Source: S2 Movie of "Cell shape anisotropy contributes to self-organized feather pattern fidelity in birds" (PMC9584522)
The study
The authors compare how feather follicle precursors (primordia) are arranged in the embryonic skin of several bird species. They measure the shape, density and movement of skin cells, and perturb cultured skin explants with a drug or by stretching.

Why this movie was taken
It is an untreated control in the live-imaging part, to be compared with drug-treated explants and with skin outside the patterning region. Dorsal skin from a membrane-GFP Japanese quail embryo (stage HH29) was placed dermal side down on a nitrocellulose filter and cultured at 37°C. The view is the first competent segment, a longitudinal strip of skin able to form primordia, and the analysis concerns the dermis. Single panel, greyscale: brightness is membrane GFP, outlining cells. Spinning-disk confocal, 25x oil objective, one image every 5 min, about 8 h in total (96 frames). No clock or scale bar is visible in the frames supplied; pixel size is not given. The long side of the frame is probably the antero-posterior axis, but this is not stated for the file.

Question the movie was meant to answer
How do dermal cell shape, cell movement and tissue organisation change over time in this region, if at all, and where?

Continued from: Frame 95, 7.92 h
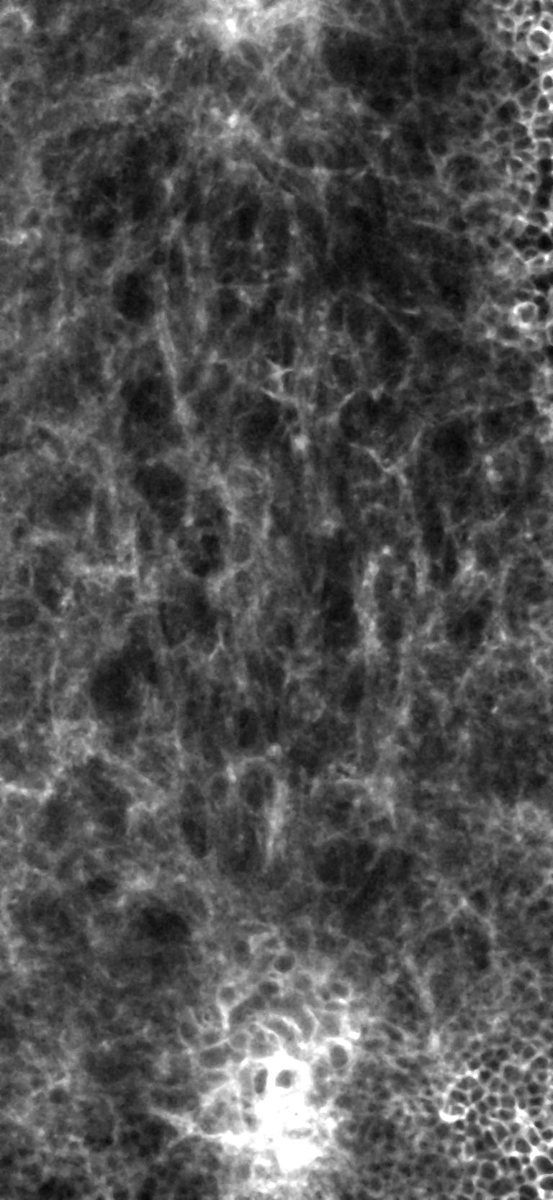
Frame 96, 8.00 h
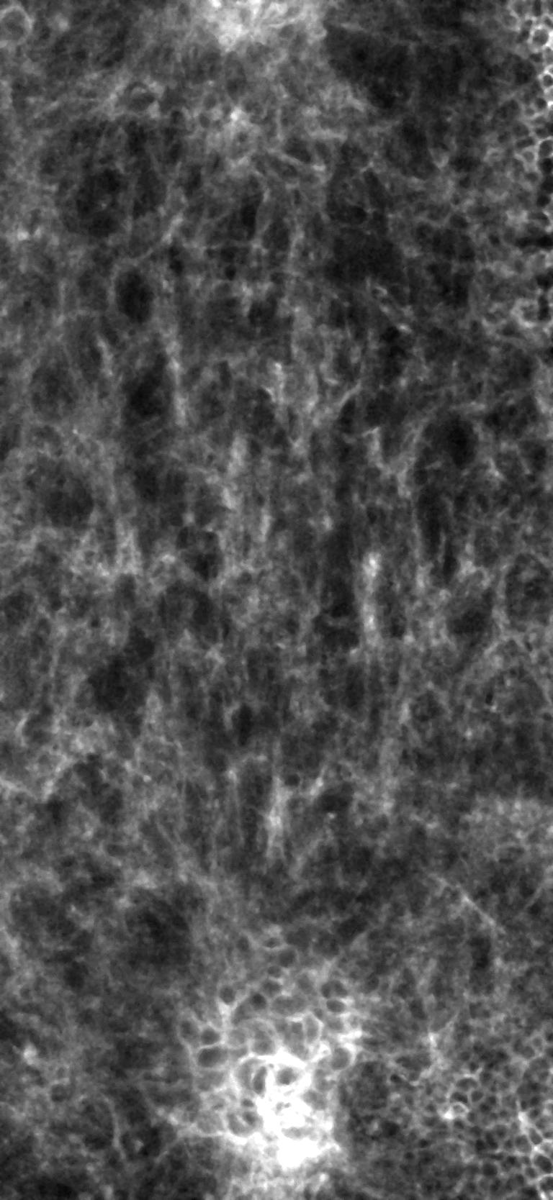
The probable condensation keeps its two-zone organisation over this last five minutes, and most of the change elsewhere looks like depth. The epithelial-looking polygons dim along the margin in one step but remain visible, back to about their contrast at 7.83 h, so the plane probably shifted slightly deeper and undid a brief shallower excursion at 7.92 h. Mid-strip files recover only a little of their order. Their loosening since about 7.4 h is therefore not explained by that excursion alone.

The collar of large rounded cells survives this shift, so it has some depth. That fits rounded dermal cells, but a bulging or tilted placode could still sit in the same plane. Several of its curved arcs now read as closed, rounded outlines. The core shows the same two dark profiles inside a largely saturated mass, so its individual cells cannot be counted.

Over 8 h, then, central dermal cells stay broadly elongated and aligned while individual strands turn over, the strip lengthens between about 3.8 and 7 h, and cells round and crowd at one end beside a less certain focus at the other. Contraction is a possible cause, but untested here.

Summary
The embryonic quail dermis behaves as a motile mesenchyme whose collective alignment outlasts its individual cell contacts. At 0 h, membrane GFP outlines slender cells and processes mostly parallel to the strip's long axis. Through about 5.6 h, mid-strip cells keep this direction while bright strands form, bend and disperse, typically within half an hour. Several early bright foci also dissolve, so brief convergence does not commit cells to an aggregate.

From about 3.8 h the strip stretches along its aligned axis at roughly 3% per hour, slowing after 6.5 h and nearly stopping after 7.2 h: about 8 to 9% in all. From 4.7 h, small foci appear beside a dim area near one end. They crowd together by 5.6 h and read as one patch at 5.73 h, when a focus change also occurs. The patch then brightens, gains rounded outlines by 6.48 h, and by 8.00 h a bright core is surrounded by larger rounded cells: a probable dermal condensation. A less certain focus at the opposite end is carried partly out of view. Crowding could involve contraction, but this movie does not test it. Latrunculin abolishes patterning in chicken explants (PMC6383868), whereas primordia still emerge in this study's treated quail movie.

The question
The movie answers this partly. Mid-strip cells stay elongated and lengthwise, far more aligned than the dermis in the unpatterned-region movie, until about 5.6 h. Order is weaker by 8.00 h; much of that drop comes with the focus change at 5.73 h, the rest gradually, partly after 7.4 h. Shape changes most near one end, where aligned or mixed processes at 5.14 h give way to crowded, rounded outlines at 6.48 and 8.00 h. Movement combines continual exchange of strands with slow tissue flow that stretches the strip. No net flow toward the aggregate was detected, and single cells were not tracked. Organisation therefore changes from a mostly continuous aligned strip to aligned tissue beside a local aggregate. Depth shifts blur changes at the margins.

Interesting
1. Large rounded cells surround the core at 8.00 h and are modestly wider than the nearest marginal polygonal cells. They could be newly recruited dermal cells losing elongation, or placode cells entering a tilted plane. Confidence is high for the two zones and low for identity. Z-stacks with E-cadherin, vimentin and laminin staining would distinguish them.

2. Foci form and dissolve before one persists, as with the radiating focus at 2.86 h and the foci that crowd together after 5.14 h. Aggregates may need a threshold of density or signalling to stabilise; in chicken, EDA lowers the mesenchymal density needed to begin a bud (PMC6383868). Confidence is moderate for the turnover and low for a threshold here. Sparse nuclear tracking with an FGF-response reporter, plus local FGF beads, could test this.

3. The strip lengthens while both ends become bright, and lens-shaped gaps lie between mid-strip files from about 5.8 h. Pulling by the foci could stretch the tissue, though explant spreading could too, and the gaps first show just after the focus change. Confidence is high for the lengthening and low for its cause. Laser cuts along and across the files, followed by recoil measurements, would test for directional tension.

